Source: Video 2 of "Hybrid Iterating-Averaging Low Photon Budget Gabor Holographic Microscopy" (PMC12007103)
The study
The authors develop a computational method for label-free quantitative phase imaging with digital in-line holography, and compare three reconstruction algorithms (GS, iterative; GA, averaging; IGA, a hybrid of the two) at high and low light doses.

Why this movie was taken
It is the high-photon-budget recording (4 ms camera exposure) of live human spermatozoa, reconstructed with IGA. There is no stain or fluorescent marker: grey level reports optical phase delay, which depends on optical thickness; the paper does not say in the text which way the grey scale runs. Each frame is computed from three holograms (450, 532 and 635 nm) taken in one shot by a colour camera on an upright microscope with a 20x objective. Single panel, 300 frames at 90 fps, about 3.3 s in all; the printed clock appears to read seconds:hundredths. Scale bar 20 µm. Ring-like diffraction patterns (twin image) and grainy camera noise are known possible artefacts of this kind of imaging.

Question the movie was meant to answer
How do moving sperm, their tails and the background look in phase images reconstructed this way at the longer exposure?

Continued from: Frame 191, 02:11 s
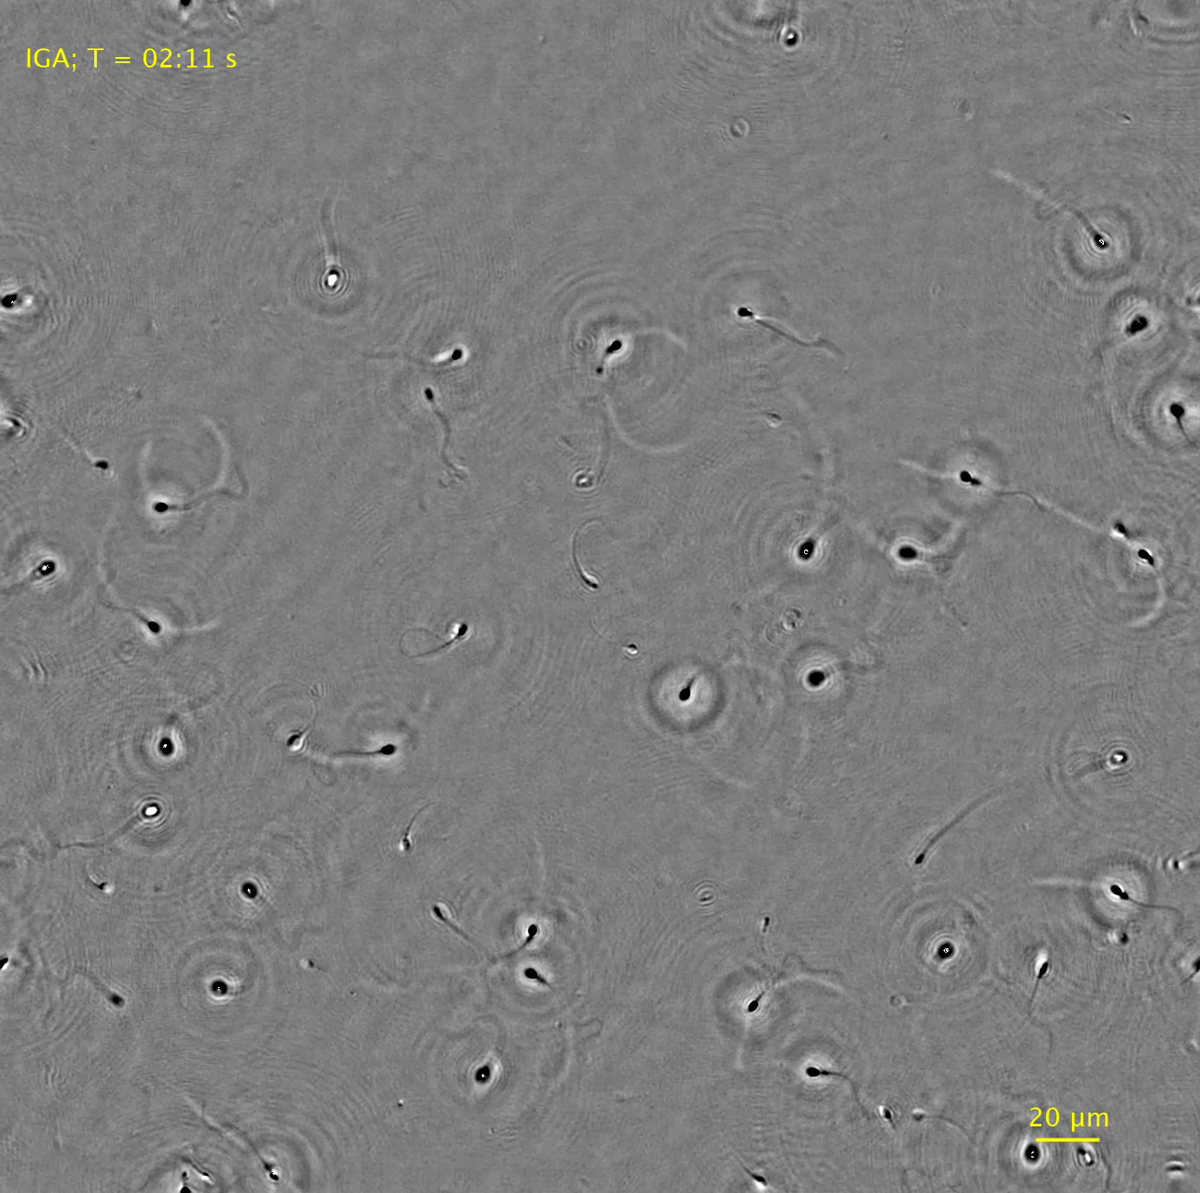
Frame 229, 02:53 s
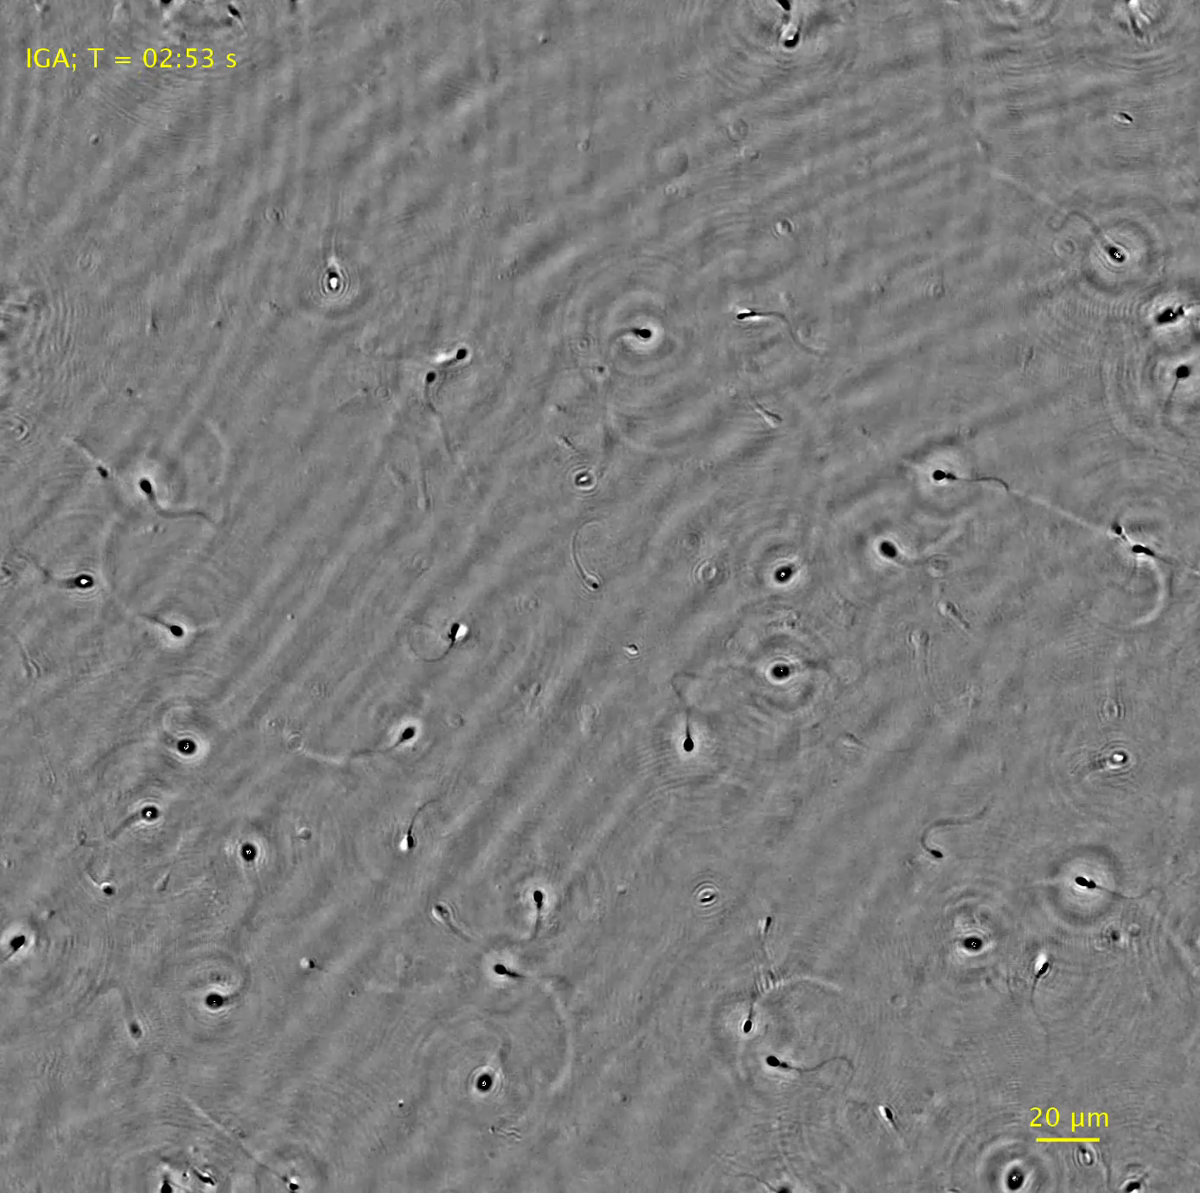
The stationary sperm above right of centre, probably the one that turned at 1.9 s, rolls again. Its head goes from compact to bright-edged to bar-like within about 0.3 s, while its flagellum passes from nearly straight to an S-wave. The return favours reversible rolling over a lasting depth change, and its unmoved head suggests tethering.

Swimmers keep their turning biases. The cell above the C-shaped sperm covers about 10 µm and now heads right, clockwise, while its lower-right neighbour swings anticlockwise to straight down over about 16 µm. The swimmer on the straight track advances about 8 µm with bends along its flagellum.

At the far right, another sperm slows as it nears a stationary head: it covers only about 2 µm here, against about 5 µm in each earlier interval, although its flagellum still bends. Contact, hindrance by the neighbour's flagellum or a weakening beat could each cause this.

Another sperm at the right holds its flagellum nearly straight for about 0.2 s, then hooks it; its head swings about 6 µm sideways without progress, so its beat is probably irregular and weakly propulsive.

The intermittent diagonal bands are probably interference or reconstruction artefacts, not fluid flow, since stationary cells do not shift with them.

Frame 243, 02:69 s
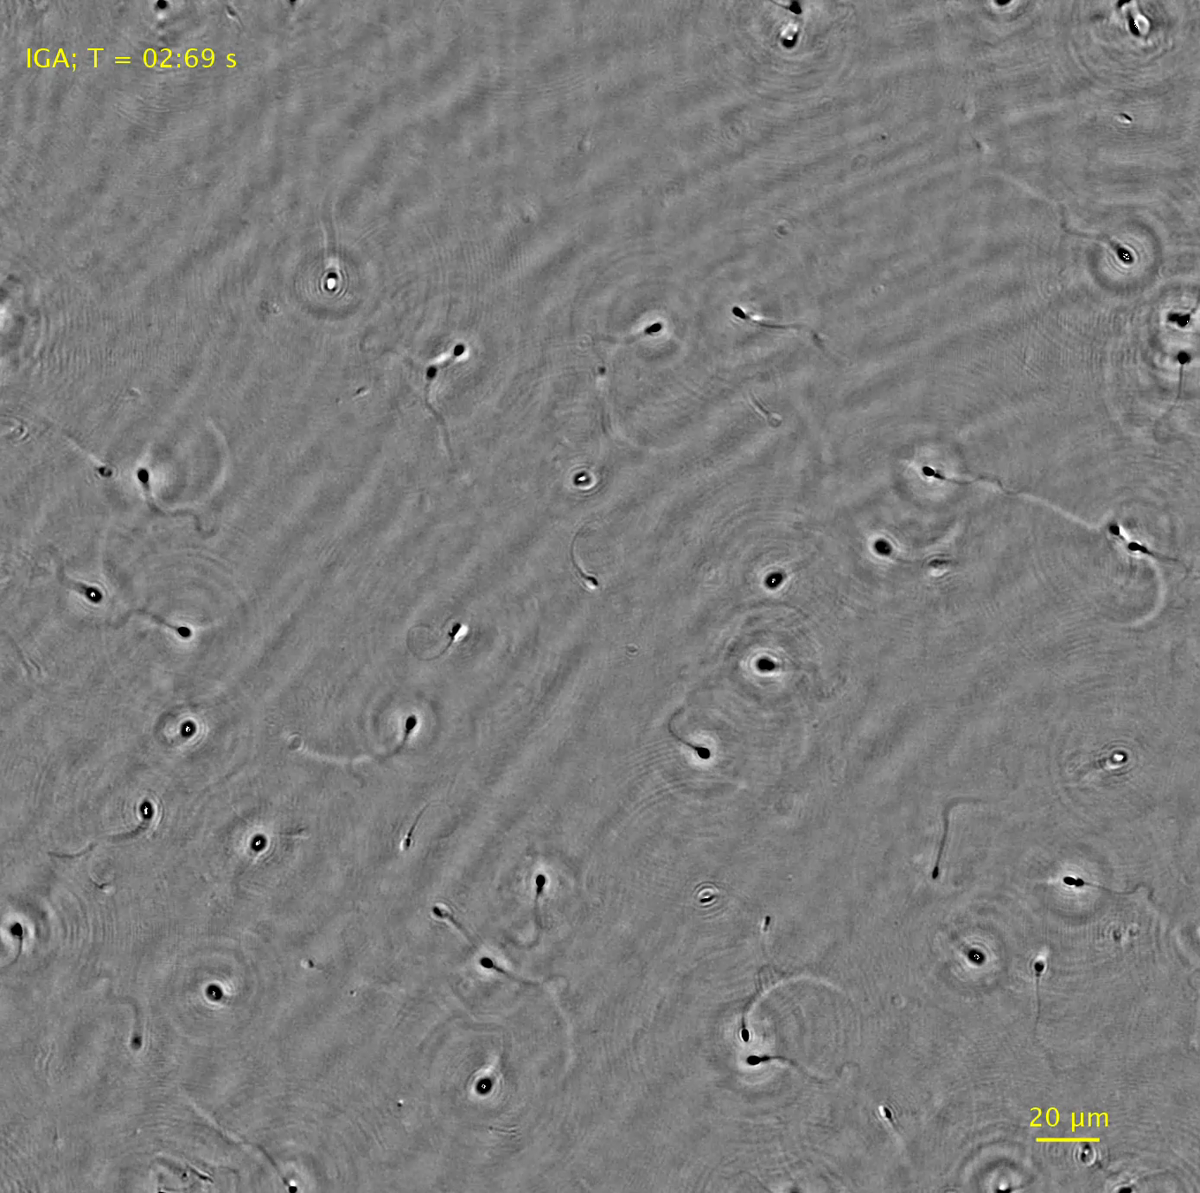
The tethered sperm above right of centre rolls back again. Its bar-like head becomes a dark, compact oval by about 2.63 s while shifting only about 2 µm, and its flagellum straightens. A change seen in both directions strengthens the case for reversible rolling, though depth wobble could add to it.

The free swimmers keep up propulsion, most covering 3-6 µm in 0.16 s. All cells jump together near 2.68 s, where frames were probably missed, so the clock-based 20-37 µm/s is an upper bound. The one to the lower right of the C-shaped cell advances about 5 µm and swings anticlockwise from straight down to downward-right; part of that swing may be head recoil within a beat.

The irregular sperm at the right releases its hook to nearly straight, while its head drops about 6 µm. This may be one effective stroke rather than steady swimming.

At the lower right, two sperm converge from about 14 to 8 µm apart, mainly because one swims leftward. The C-shaped cell passes into the strongly curved phase of its regular beat, while the slower looped cell changes little.

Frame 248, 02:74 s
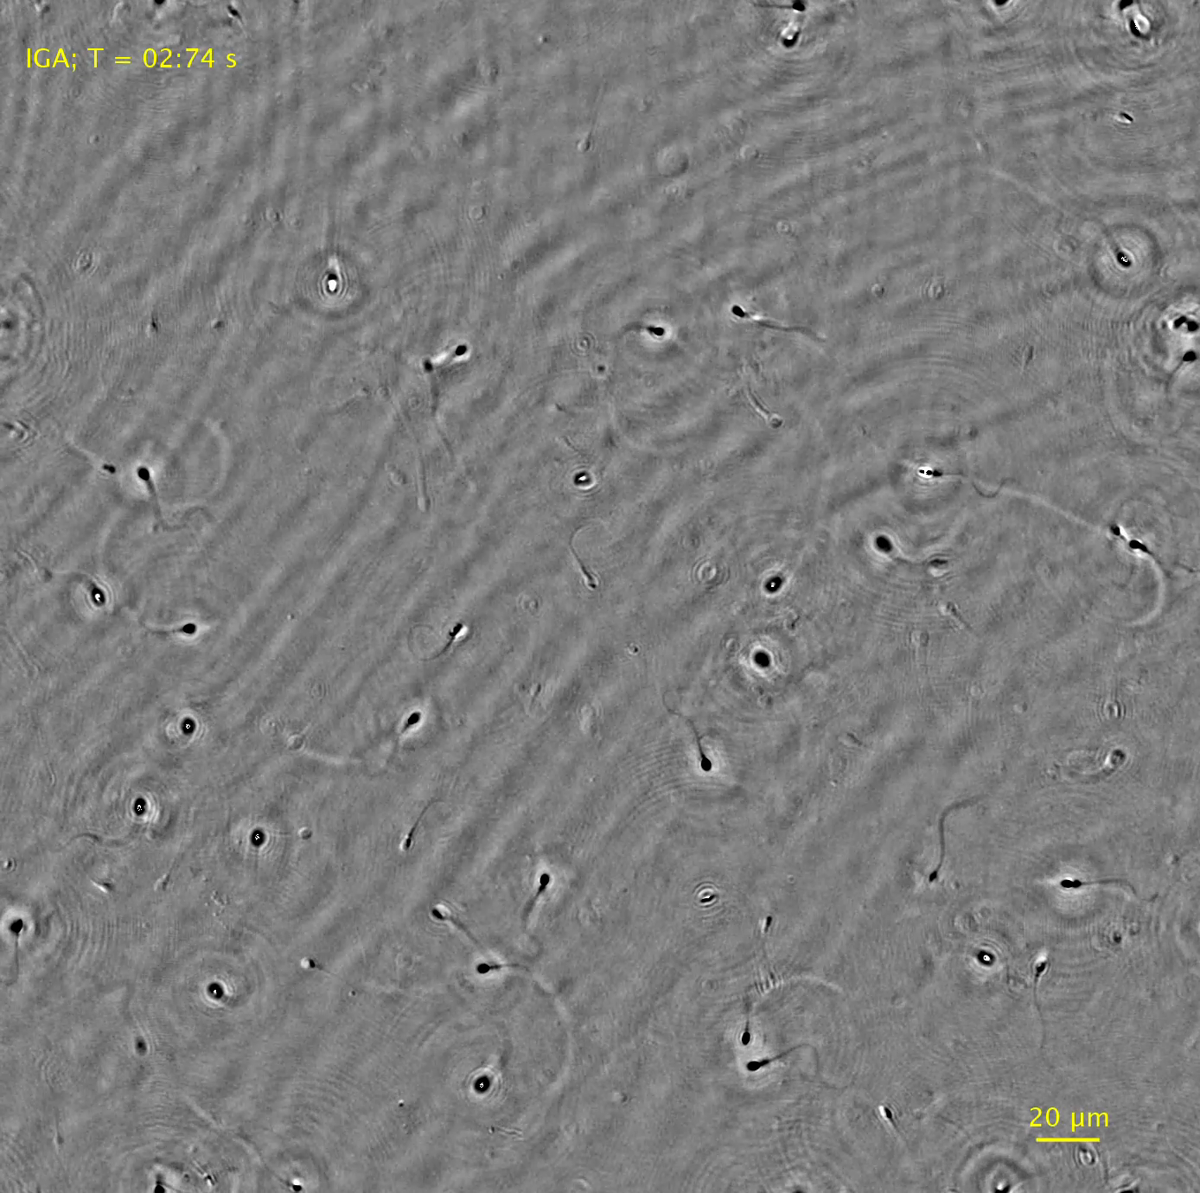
The free swimmers are caught mid-beat here: over 0.055 s the heads yaw more than they advance. The sperm to the lower right of the C-shaped cell moves only about 4 µm, but its head swings smoothly clockwise by roughly 40°, from downward-right back toward straight down. Meanwhile the sharp bend near its head moves away along the flagellum, leaving the proximal part straighter. This fits dynein-driven bends travelling tipward, with the head recoiling against them, so most of the preceding anticlockwise swing was probably recoil rather than turning of the swimming path. If this is half a beat, the frequency would be about 9 Hz, a rough guess.

The irregular sperm at the right re-bends its flagellum into an S-wave with about 2 µm of head movement, again weakly propulsive. The lower-right pair stop converging, staying about 9 µm apart.

Faint rings and tailed forms stand out as the background bands strengthen, in the same fixed places where similar forms stood at the start of the recording but with reversed contrast. They are therefore probably stationary objects incompletely removed with the background, some perhaps motionless sperm, rather than newly arrived cells.

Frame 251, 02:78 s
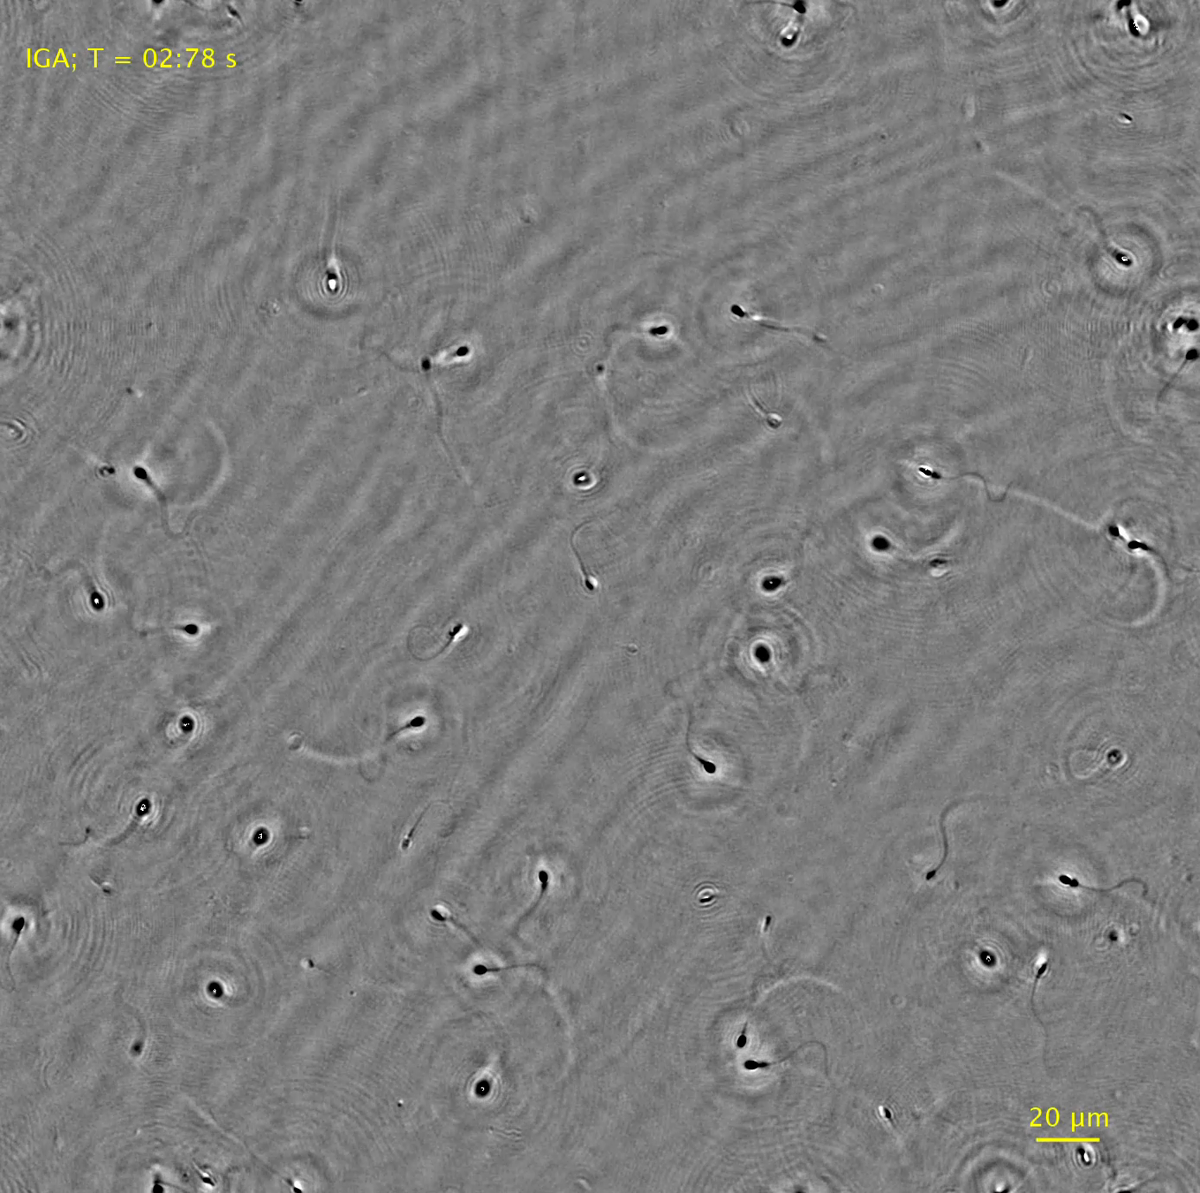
The free swimmers complete the other half of a beat: heads swing back with little forward progress. The sperm to the lower right of the C-shaped cell moves only about 1.5 µm, yet its head turns anticlockwise from nearly straight down to downward-right, and a sharp bend re-forms just behind it. This reversal strengthens the recoil reading. If the two downward-right positions mark similar beat phases, one cycle takes roughly 0.1 s, or about 10 Hz.

Beats are not synchronised. The sperm swimming up and right at the lower left swings its head clockwise, while one at the left swings anticlockwise. At the lower right, the leftward swimmer shows a deep distal hook as its head barely moves, probably a bend that has travelled toward the tip.

A loop-tailed sperm at the right darkens from a ringed to a compact head, probably by rolling or changing depth.

The faint tailed forms vanish within single frames and return in the same places. Their visibility therefore follows the background, and says nothing about whether they are cells; motionless sperm remain possible.

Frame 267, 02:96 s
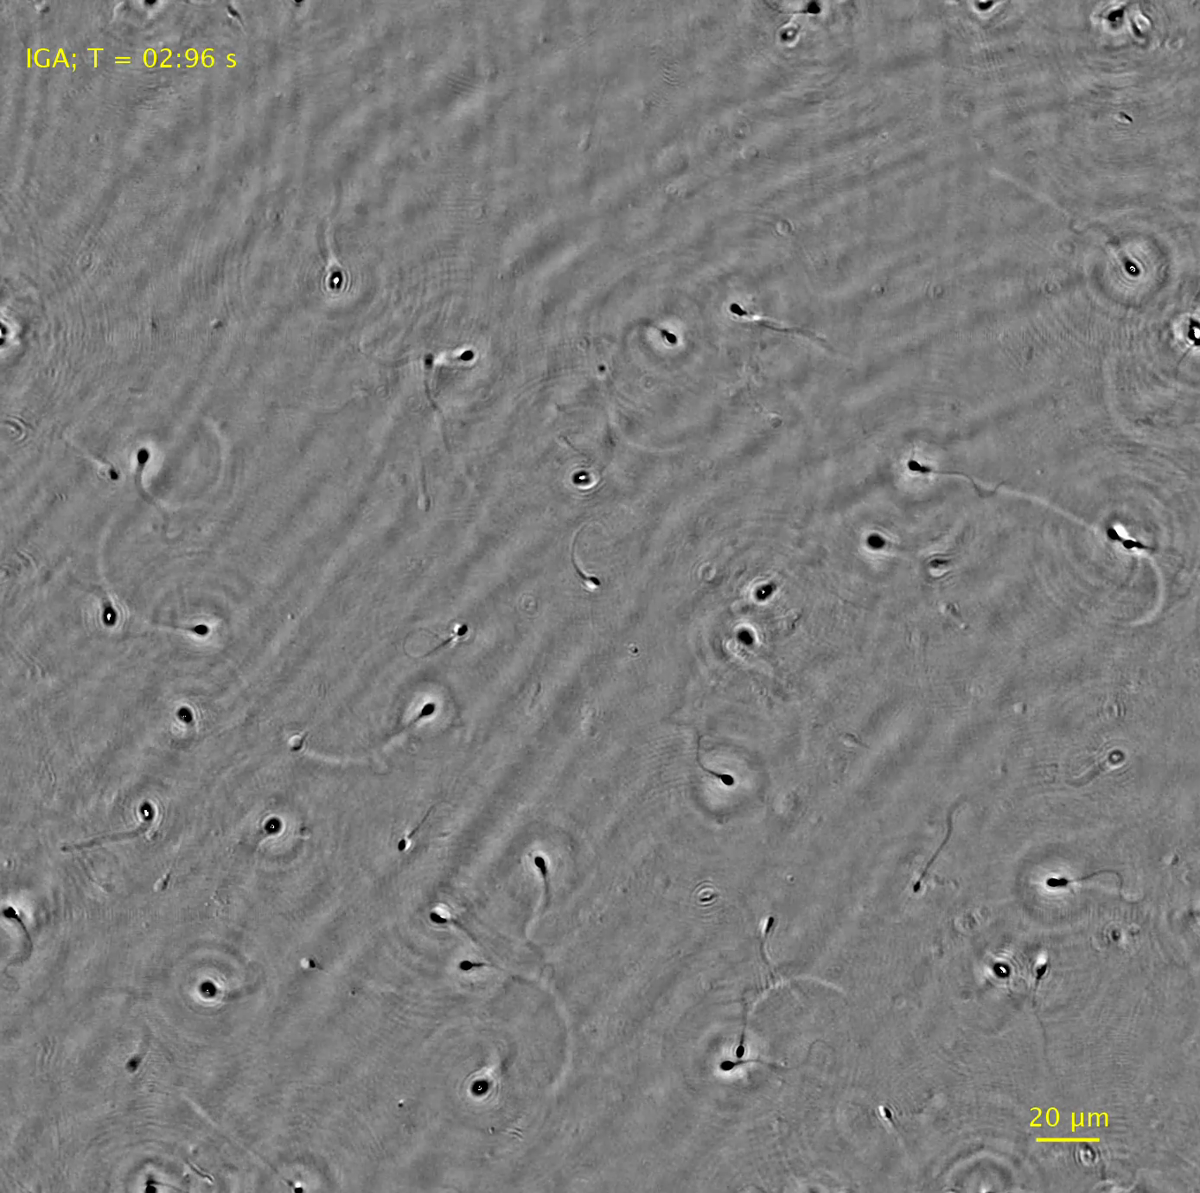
Over about 0.18 s, the side-to-side beating adds up to forward swimming: most free sperm advance 3-7 µm, whereas the two preceding short intervals showed mostly yaw. All cells jump together near 2.81 s, so a few frames were probably missed and these are at most about 17-40 µm/s. The sperm to the lower right of the C-shaped cell moves about 7 µm and again points downward-right. Over a longer stretch it makes about 26 µm/s, so at 9-10 Hz it gains roughly 3 µm per beat. The sperm above the C-shaped cell advances about 4 µm and tips from rightward to downward-right, a swing that may be mostly recoil.

At the lower right, the leftward swimmer crosses just ahead of the downward-swimming sperm and continues about 8 µm without obvious deflection, so any contact was brief, or their depths differ. Right of the C-shaped cell, two broad-headed swimmers close from about 22 to 16 µm apart.

The loop-tailed sperm at the right opens its flagellum, closes it and begins to open again with its head almost fixed, a beat of about 5 Hz without propulsion. At the lower left, another sperm's distal loop opens while its head shifts only about 2 µm, probably a tethered cell. The rolling sperm above right of centre stays compact, so its rolling is intermittent.

